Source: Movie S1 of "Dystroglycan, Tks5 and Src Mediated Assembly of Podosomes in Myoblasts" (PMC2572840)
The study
The authors examine how cultured mouse myoblasts (muscle precursor cells) attach to and spread on a surface, and what the adhesion receptor dystroglycan and its partner proteins do there. They use staining of fixed cells, protein-binding assays and some live imaging.

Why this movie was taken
It adds live imaging to the fixed-cell staining. An H2k mouse myoblast on a glass-bottom dish transiently expresses GFP-actin (shown in grey, brighter where there is more labelled actin) and is stimulated with the phorbol ester PDBu, a drug that activates protein kinase C. No other marker is shown. Single panel, 63× objective, one frame every 30 s according to the caption, 45 frames. A small clock at top left is hard to read. When PDBu was added relative to the first frame is not stated, and no scale bar is given.

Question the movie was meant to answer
How is actin arranged in a PDBu-stimulated myoblast, where in the cell, and does that arrangement change or stay the same over time?

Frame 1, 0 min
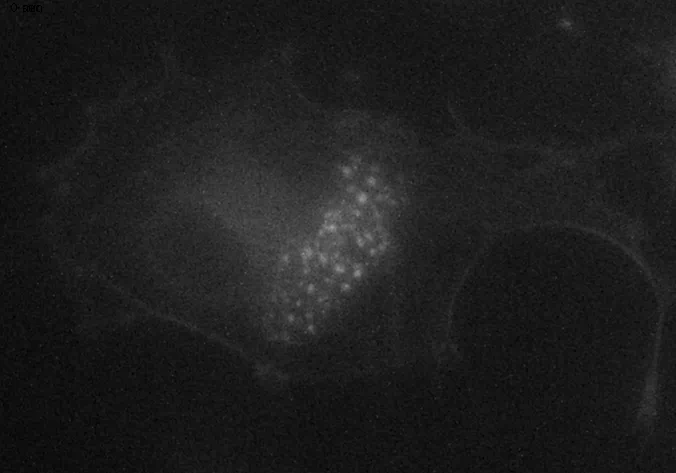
This mouse myoblast is gripping glass through actin-based structures, and the filming asks how protein kinase C signalling organises them. Myoblasts usually anchor through integrin adhesions tied to contractile stress fibres. In other cells, such as vascular smooth muscle, phorbol esters like PDBu promote podosomes, through Src and Cdc42 (PMC4364673): short columns of Arp2/3-branched actin on the ventral membrane, ringed by adhesion proteins, which turn over within minutes and can degrade matrix. GFP-actin joins filaments but also floats as free monomer, so puncta report local concentration of actin, while haze reflects monomer and cell thickness.

Here the cell has already gathered actin into about fifty discrete puncta, packed into one elongated patch beside the diffusely bright, probably thick, cell body. The rest of the spread cell shows no obvious stress fibres, only faint actin along its margins, including concave edges probably under cortical tension. There is no scale bar, but neighbouring puncta lie roughly an eighth of a nuclear width apart, probably 1.5 to 2 µm. That spacing and the clustering suggest podosome cores, though without a ring marker such as vinculin, or a test of matrix degradation, this stays an inference; actin-coated vesicles could also look punctate. Since the patch exists at clock zero, PDBu probably acted earlier, and its assembly is not seen. The open question is whether individual puncta persist or are continually replaced within a lasting patch.

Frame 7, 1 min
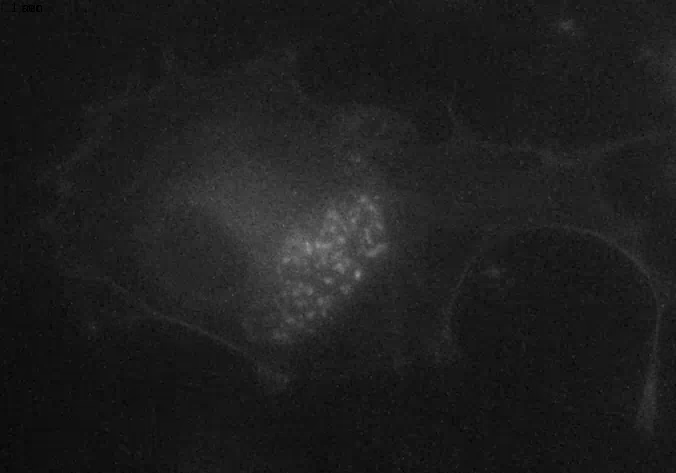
The myoblast is remodelling its actin patch from both ends, most strongly at the end farthest from the lower cell margin, while keeping the middle. At that far end two bright outer cores fade together and are gone by 1 min, a third further in dims but stays, and only a faint remnant marks the old tip, so about two thirds of the core actin there is lost. The end nearest the lower margin loses about a third. Because the middle cores together stay as bright, bleaching or whole-field defocus cannot explain the loss, though local membrane lifting could. Probably filament severing and depolymerisation outpace Arp2/3-driven assembly at the ends.

Meanwhile, actin becomes more crowded on the side facing the cell body, and along the opposite edge round puncta give way to short bars and a curved segment. In other cells podosomes split and fuse; either could produce these shapes, as could new actin filling gaps between cores.

Many puncta hold their positions, and the array shows no common drift, which favours anchored podosome-like cores over moving vesicles. The cell margins barely change, so this is local turnover rather than whole-cell retraction. Exact rates are uncertain by a factor of two: the clock gives 15 s per frame, the stated interval is 30 s.

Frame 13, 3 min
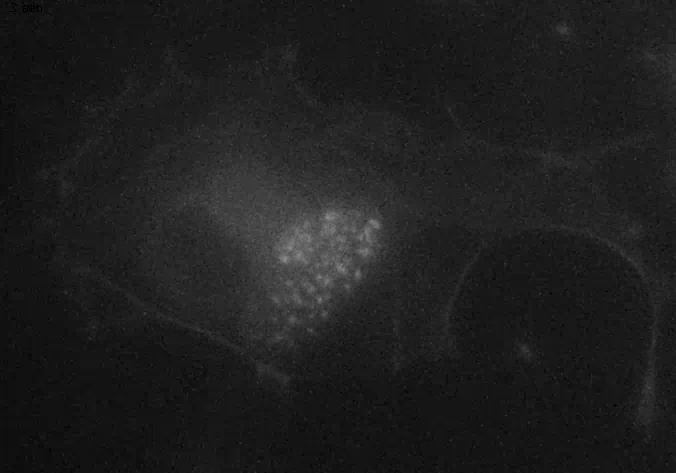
The myoblast keeps its actin patch but rebuilds it core by core, and the patch becomes more compact. Puncta at the end farthest from the lower cell margin continue to fade: the faint remnant there disappears and the patch border steps back. Just inside that border, actin gathers into a bright cluster, so local assembly continues beside the loss.

The short bar on the outer edge breaks up early in the interval, leaving smaller puncta. This fits splitting, or dissolution with new cores forming nearby; one label cannot separate them. A neighbouring punctum, by contrast, stays in place throughout, though its brightness varies. Cores therefore seem to differ in lifetime, and an anchored core can persist while its actin probably keeps exchanging, as shown for podosomes elsewhere.

The cell margins hold nearly still, which again argues against general retraction. The uneven loss probably reflects local differences in Arp2/3 activity, contractility or adhesion, none of which is labelled here.

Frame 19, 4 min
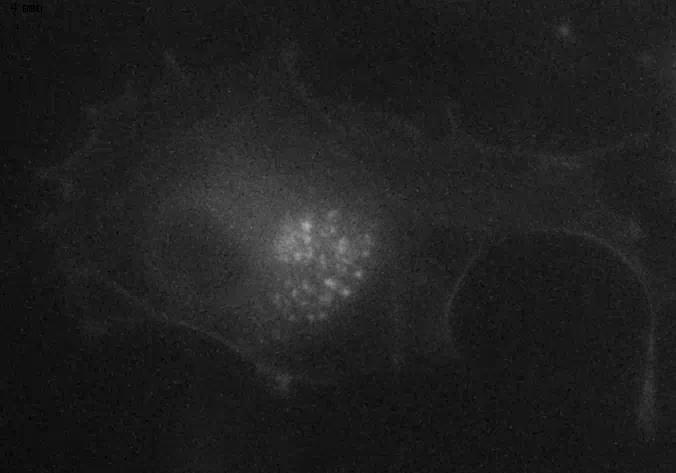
The myoblast now dismantles actin cores at both ends of the patch while building them up within it, so the elongated patch becomes nearly round with little net loss. The bright cluster that had gathered at the end farthest from the lower cell margin fades, so it was short-lived. At the opposite end, one core near the margin brightens for about half a minute in place, then disappears along with its neighbours.

Actin meanwhile intensifies beside the cell body, and a short bar forms in the lower part of the patch, by fusion or new assembly between cores. These gains balance the losses: the actin held in cores stays about the same overall and the patch area falls by only a few per cent. A punctum on the outer edge stays put throughout, so the patch is reshaped by selective loss and local assembly rather than by being pulled inward as a unit. Actin and Arp2/3 released from dissolving cores may feed the surviving ones, but this label cannot trace that exchange. The cell margins still hold, so the remodelling remains confined to the patch.

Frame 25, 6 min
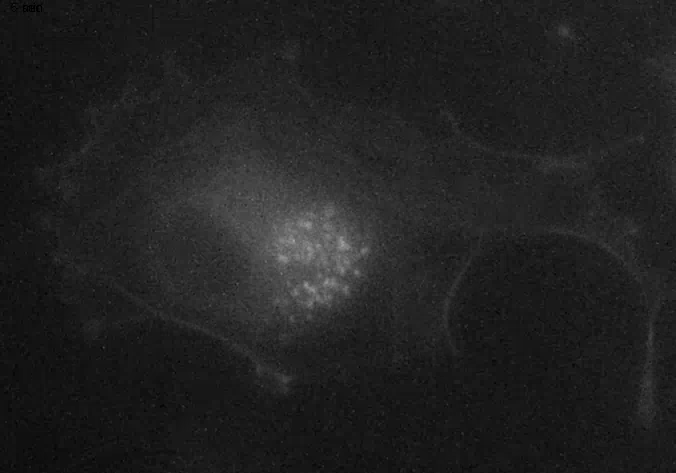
The myoblast still holds its patch at roughly constant size and total core actin while exchanging actin among cores inside it, so assembly and loss stay close to balance. A prominent core beside the cell body stays in place for most of the interval, then fades. In the lower part of the patch, faint, separate puncta gradually give way to brighter, irregular clumps, probably through renewed Arp2/3-driven assembly with neighbouring cores joining, though fusion cannot be resolved here. The row nearest the lower cell margin thins further.

A core on the outer edge brightens midway and dims again without clearly leaving its place, which supports an anchored core whose actin content fluctuates. In dendritic-cell podosomes, actin polymerisation and myosin IIA tension underlie such fluctuations (PMC5062568). Another core on the outer edge has now stayed at its site since clock zero, although its brightness varies, so long-lived and short-lived cores share one patch. The cell margins barely move, and the cell maintains a lasting patch from cores of very unequal lifetime.

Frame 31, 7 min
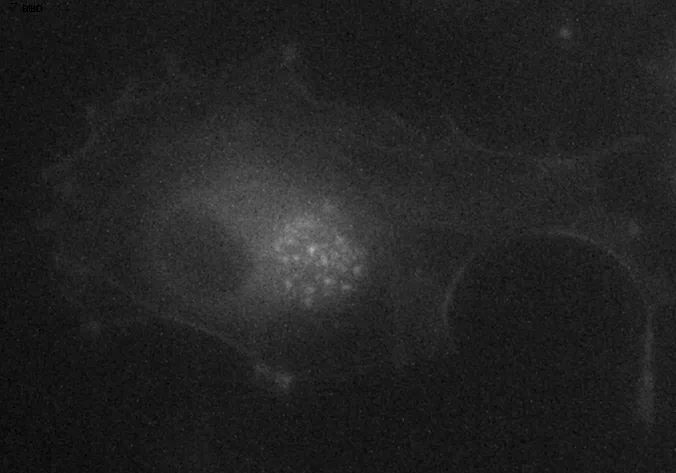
The myoblast's patch now begins to shrink again, losing about a fifth of its area from its two ends while its middle keeps its actin. The irregular clumps in the lower part lose their bridging actin early on and resolve into spaced puncta. The clumping was therefore reversible, fitting podosome splitting or loss of actin between cores, although dissolution and replacement remain possible.

The faint puncta nearest the lower cell margin disappear, and cores dim along the upper and outer flank, where the outermost persists for several frames before fading. Late in the interval, one core near the centre brightens sharply while its neighbours stay modest, so assembly is still being set locally, probably through Arp2/3, even as loss takes over at the rim.

The cytoplasmic haze around a dark oval, probably the nucleus, goes on strengthening slowly. The cell margins stay as sharp as before, so a focus shift is a poor explanation for the fading cores. The haze could be actin released from cores or a thickening cell body, which one label cannot separate. The margins largely hold position, and loss again proceeds without general retraction.

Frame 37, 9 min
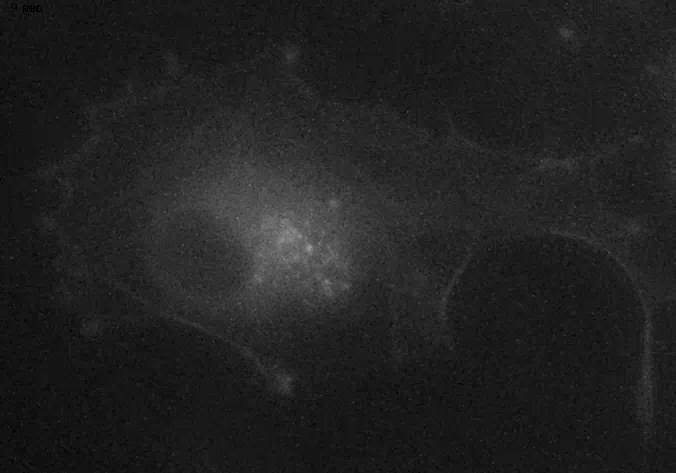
The myoblast dismantles the outer and lower parts of its patch faster than it replaces them, so actin becomes concentrated beside the nucleus. The lower cores stay distinct at first; then those nearest the lower cell margin dissolve, neighbours further in become linked into short irregular bars, and these too fade to a few dim remnants. The outer-edge core that had kept its site since clock zero also fades away, ending a life of more than 8 min by the clock. Filament disassembly probably now outpaces Arp2/3-driven assembly there.

On the nuclear side, actin merges into a brighter, poorly resolved cluster, and a faint punctum appears late beside the nucleus, suggesting local assembly. The prominent central core dims and rebrightens in place, the best evidence so far that an anchored core's actin fluctuates. An isolated punctum at the patch's upper edge also persists and becomes clearer. The patch's centre therefore shifts mainly by unequal loss and gain; surviving cores creep by less than one core spacing.

The cell margins stay equally sharp as the cores fade, so simple defocus explains this loss poorly, although local membrane lifting remains possible. Their nearly fixed outline again argues against whole-cell retraction.

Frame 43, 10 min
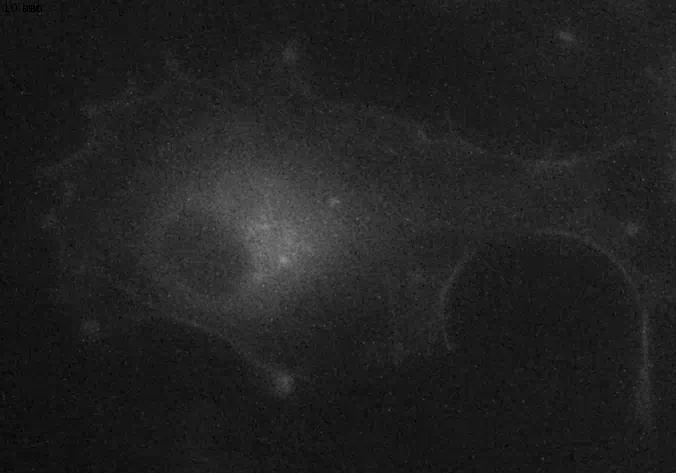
The myoblast has now dissolved nearly all of its outer patch, leaving a few actin cores in the haze beside the nucleus. The lower, outer remnants fade first, within the early part of the interval. The prominent central core then dims where it stands and does not recover, so its earlier fluctuations ended in disassembly.

As it fades, two cores become distinct nearer the nucleus. One weakens by the end; the other holds its position and becomes the brightest punctum, so local assembly, probably through Arp2/3, continues within an overall decline. The patch again shifts by replacement rather than by travel. The isolated upper punctum outlasts its neighbours, underlining how unequal core lifetimes are.

The haze and still-crisp margins argue against bleaching or defocus as the sole cause, though ventral membrane lifting or light stress could contribute. The cell stays spread as its patch shrinks, so these cores are probably not its only anchorage.

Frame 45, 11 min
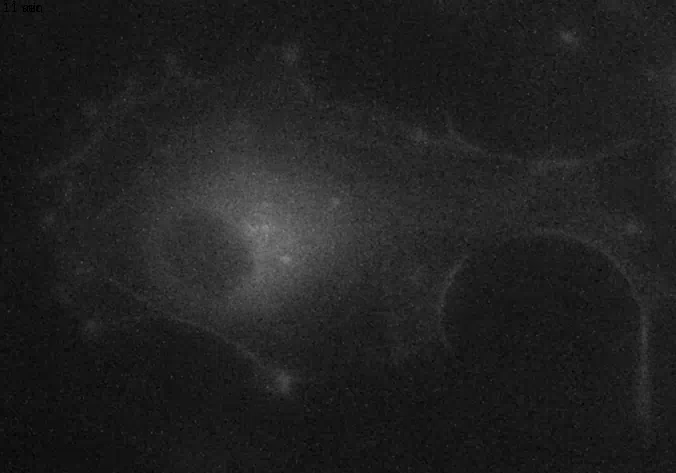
The myoblast ends the recording with its patch reduced to a few actin cores beside the nucleus, and even in this short interval the loss continues. The unresolved actin next to the brightest core fades into the haze, and a faint core at the nuclear edge goes with it. The brightest core stays in place but dims slightly, so assembly there no longer clearly matches disassembly. The isolated upper punctum weakens a little, while a small group at the nuclear edge becomes slightly more distinct, perhaps through local assembly; both changes rest on a single frame.

Across the movie, PDBu-treated actin forms a clustered, podosome-like array whose cores fluctuate, dissolve and are replaced largely in place. The array itself is not stable: it shrinks toward the nucleus while the cell stays spread. Whether this reflects fading protein kinase C signalling, normal podosome turnover or light stress cannot be decided without an untreated control, the time of drug addition and an adhesion marker.

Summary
This myoblast concentrates actin into puncta that resemble podosome cores: small columns of branched filaments which, in other cells, grow by Arp2/3-driven assembly, bear myosin tension and turn over within minutes. At 0 min, about fifty cores already fill an elongated patch beside the cell body, so the movie shows maintenance and loss, not PDBu-triggered assembly. From 0 to about 2.5 min, the cell dismantles cores at both ends, most at the end farthest from the lower margin. From about 3 to 6 min, gain and loss nearly balance: the patch becomes round at almost constant area and core actin, while cores brighten, fade, clump and separate inside it. From 6 min shrinkage resumes; a fifth of the area is gone by 7 min and about 60% by 10 min, as new cores become rare and the surviving actin lies beside the nucleus. By 11 min only a few cores remain. The cell stays spread with little marginal movement, so other adhesions, not labelled here, probably hold it. Times follow the clock (15 s per frame), which disagrees with the caption's 30 s interval.

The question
The movie answers this partly. Actin is arranged mainly as discrete puncta in one patch beside the cell body, plus thin bands along concave margins; no clear stress fibres appear. The arrangement changes: the elongated array at 0 min is compact at 3, round from 4 to 6, irregular and near the nucleus at 9, and reduced to a few cores at 11 min. Within the patch, roughly half the core sites still hold a core 4 min later, well above chance, and one outer core keeps its site for more than 8 min, while many others disappear or form within a minute or two. The array as a whole does not travel. Two companion recordings of PDBu-treated myoblasts also show actin clusters that come and go, at the periphery and beneath the nucleus, so transience is not peculiar to this cell. Podosome identity and dependence on PDBu remain unproven: there is one marker and no untreated control.

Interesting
1. The patch retreats toward the nucleus by unequal core loss and gain. This could reflect graded adhesion, contractility or membrane-to-glass distance. I am fairly confident of the shift, but unsure of its cause. TIRF imaging with vinculin and myosin markers, over several cells, would separate local lifting from disassembly.

2. Cores join into short bars and clumps around 6 min, then resolve into puncta by 7 min. They may fuse and split, or share actin bridging between them. I am moderately confident of the reversible pattern, but not of the mechanism. Faster super-resolution imaging of actin and cortactin, with acute Arp2/3 inhibition, could test it.

3. The spread margins outlast the patch, and haze beside the nucleus is about 40% stronger at 11 min than at 0, while the whole cell's fluorescence stays within about 10%. The cell may not need the cores to stay attached, and their actin may return to the monomer pool. The first is likely; the second is a guess, since thickness and focus also affect haze. Integrin-adhesion imaging, and photoactivated actin with a volume marker, would test them.

